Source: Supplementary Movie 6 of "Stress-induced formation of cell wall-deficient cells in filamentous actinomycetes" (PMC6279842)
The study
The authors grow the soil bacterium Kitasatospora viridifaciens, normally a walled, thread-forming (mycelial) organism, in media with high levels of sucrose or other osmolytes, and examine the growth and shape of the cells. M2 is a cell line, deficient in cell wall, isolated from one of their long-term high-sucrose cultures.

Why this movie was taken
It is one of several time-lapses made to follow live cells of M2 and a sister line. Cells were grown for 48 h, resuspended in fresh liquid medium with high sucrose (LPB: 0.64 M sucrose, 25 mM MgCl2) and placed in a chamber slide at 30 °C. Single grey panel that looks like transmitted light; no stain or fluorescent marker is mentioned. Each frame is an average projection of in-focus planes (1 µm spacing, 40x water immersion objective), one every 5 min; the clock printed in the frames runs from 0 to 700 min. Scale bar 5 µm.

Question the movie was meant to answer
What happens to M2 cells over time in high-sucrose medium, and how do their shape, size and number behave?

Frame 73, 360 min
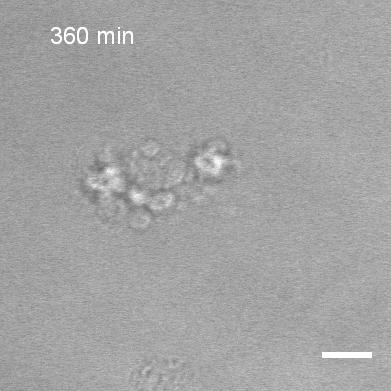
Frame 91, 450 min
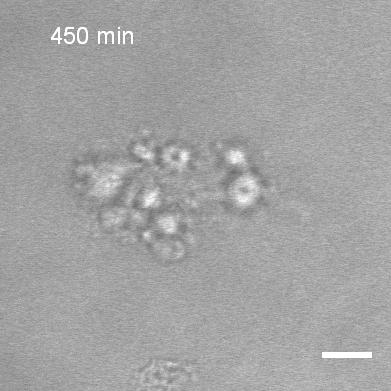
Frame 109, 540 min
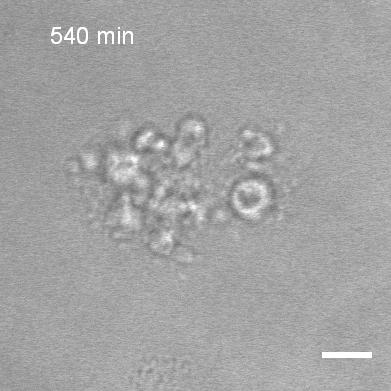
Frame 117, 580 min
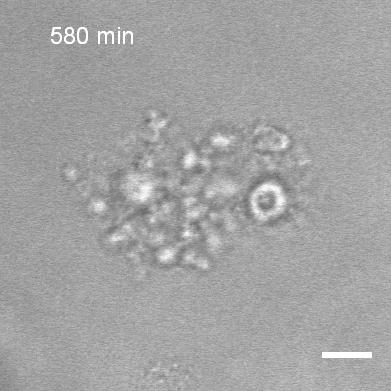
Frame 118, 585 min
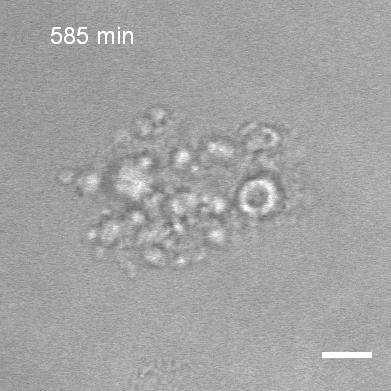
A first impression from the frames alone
Thin thread with a distal bead on the supposedly non-budding large daughter. Seen: a small bead lies about 5 µm from the daughter's centre at 440 min. At 460 min a faint thin line runs from its rim toward a bead about 7.5 µm away. The bead is still about 7 µm away at 480 min, and at 500 min a bead sits beside the rim, about 3 µm from the centre. The notes do not mention this and say the daughter stops visibly budding after about 435 min. Inference: it may have kept exporting membrane as a thin beaded tube that extended and then retracted, so a smooth round outline need not mean that surface shedding had stopped. A passing string of debris could look similar.

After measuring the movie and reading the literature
Beaded thread beside a wall-less daughter cell
For about an hour a faint row of beads reaches up to about 8 µm from one daughter of a wall-less bacterium, most simply a thin membrane tube of the kind already known for this strain, although it was traced right to the cell in one frame only.

Wall-less bacteria multiply without a division machine: excess membrane forms blebs, tubes or inner vesicles that pinch off. Movie 6 follows one M2 cell and is offered as blebbing. Was a large, apparently quiet daughter still giving off membrane as a thread?

Three things must be said first. Attachment and membrane identity cannot be tested without a dye. Outward extension failed its test: distance did not rise significantly with time (P=0.36 and 0.40). And everything below concerns one thread on one daughter.

The observation itself holds. Beads lie 5.0 µm from the daughter's centre at 440 min, in a row out to 8.3 at 460, at 8.0 at 475, 7.3 at 480 and within 4 µm by 500 min. Beads at 5 µm or more occur in 7 of 11 frames from 440 to 490 min and in none of the 20 frames just before and after. A line test with no hand-picked ends puts 460 and 470 min at about twice the brightest of 60 empty-field controls; 475 min barely passes and 465 min fails. The line can be followed to the rim, there drawn to a point, in one frame only.

Passing debris fits poorly: each of four bright strays elsewhere was gone by the next frame, whereas this material stayed for about an hour. A lone cell in Movie 5 had no beads around it in 93% of 82 frames. The same strain makes clear beaded tubes in Movie 7 and brief strands in Movie 5. A tethered, beaded membrane strand is therefore the best reading, as inference.

The first reader's larger claim is weaker. The fall in distance from 475 to 505 min is steady, but I chose that window afterwards, and a strand swinging out of focus would look the same. Beads were on this side from 385 min, so the strand may be old material. The daughter kept enlarging, but its long axis showed no alignment with the beads. Fresh export is possible, not shown.

The paper does not mention this event; its Movie 6 stills end at 195 min. It does show tubulation in M2, by stain in Fig. 6c and by time-lapse in Fig. 6f, and draws beaded tubes in Fig. 6g. Listeria wall-less cells are known to stay joined to their progeny by beaded membrane strands that stretch and retract. What remains new is one unstained thread in a lineage labelled blebbing. A membrane dye, cytoplasmic GFP and imaging every few seconds would settle attachment and retraction.

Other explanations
(a) Vesicles shed earlier, joined by leftover strand or slime and flapping, with no new export: about 25%. For: beads on that side from 385 min, no significant extension trend. Against: beads at 5 µm or more only in 440-490 min; not excluded. (b) Passing debris string: about 7%. Against: stays about an hour, while 4 of 4 bright strays vanished within one frame; a string stuck to the cell is not excluded. (c) Noise, diffraction ring or projection artefact: about 3%. Against: beads of 10-14 SD, no such peaks in the empty control patch in 36 of 36 frames. Averaging planes taken at different moments may blur or double a moving bead. (d) Apparent retraction is rotation out of focus: about even with true retraction.

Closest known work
Nearest: PMC5123018 (opened, passages): Listeria L-forms; vesicles remain joined to the mother by thin beaded membrane strands (pearling) that stretch under flow and retract when flow drops, with cytoplasmic continuity shown by bleaching. Same form, better evidence, different species. PMC6279842 (source, opened): tubulation with beaded tubes in the same strain and medium; differs in that this movie is labelled blebbing. What is left as new: only one unstained instance of a thread in a lineage shown as blebbing. PMC4244569 (opened, passages): blebbing and tubulation as general L-form proliferation, including an actinobacterium. PMC9500057 (opened, passages): K. viridifaciens L-forms with membrane protrusions by electron microscopy. PMC8692008, PMC3603455 (abstracts only): L-form blebbing or tubulation.

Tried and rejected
Extension trend: not significant. Alignment of the daughter's long axis with the beads: none (axis 57-147 degrees at 440-500 min, beads mostly 0-30), so no pulling claimed. First blob tracker wandered about 9 px; replaced by segmentation. Frame 109 segmentation failed and is not used. First lone-cell control mis-tracked and discarded, redone; it searched 3.6-9.5 µm out, not the nearer ring. Hand-picked path test replaced by a rule-based one. The empty-field detector also gave weak single-frame hits (5-6 SD, 7 frames up to frame 100), so isolated 5-6 SD beads are weak evidence. Stage jitter up to about 6 px does not explain distances measured relative to the daughter.

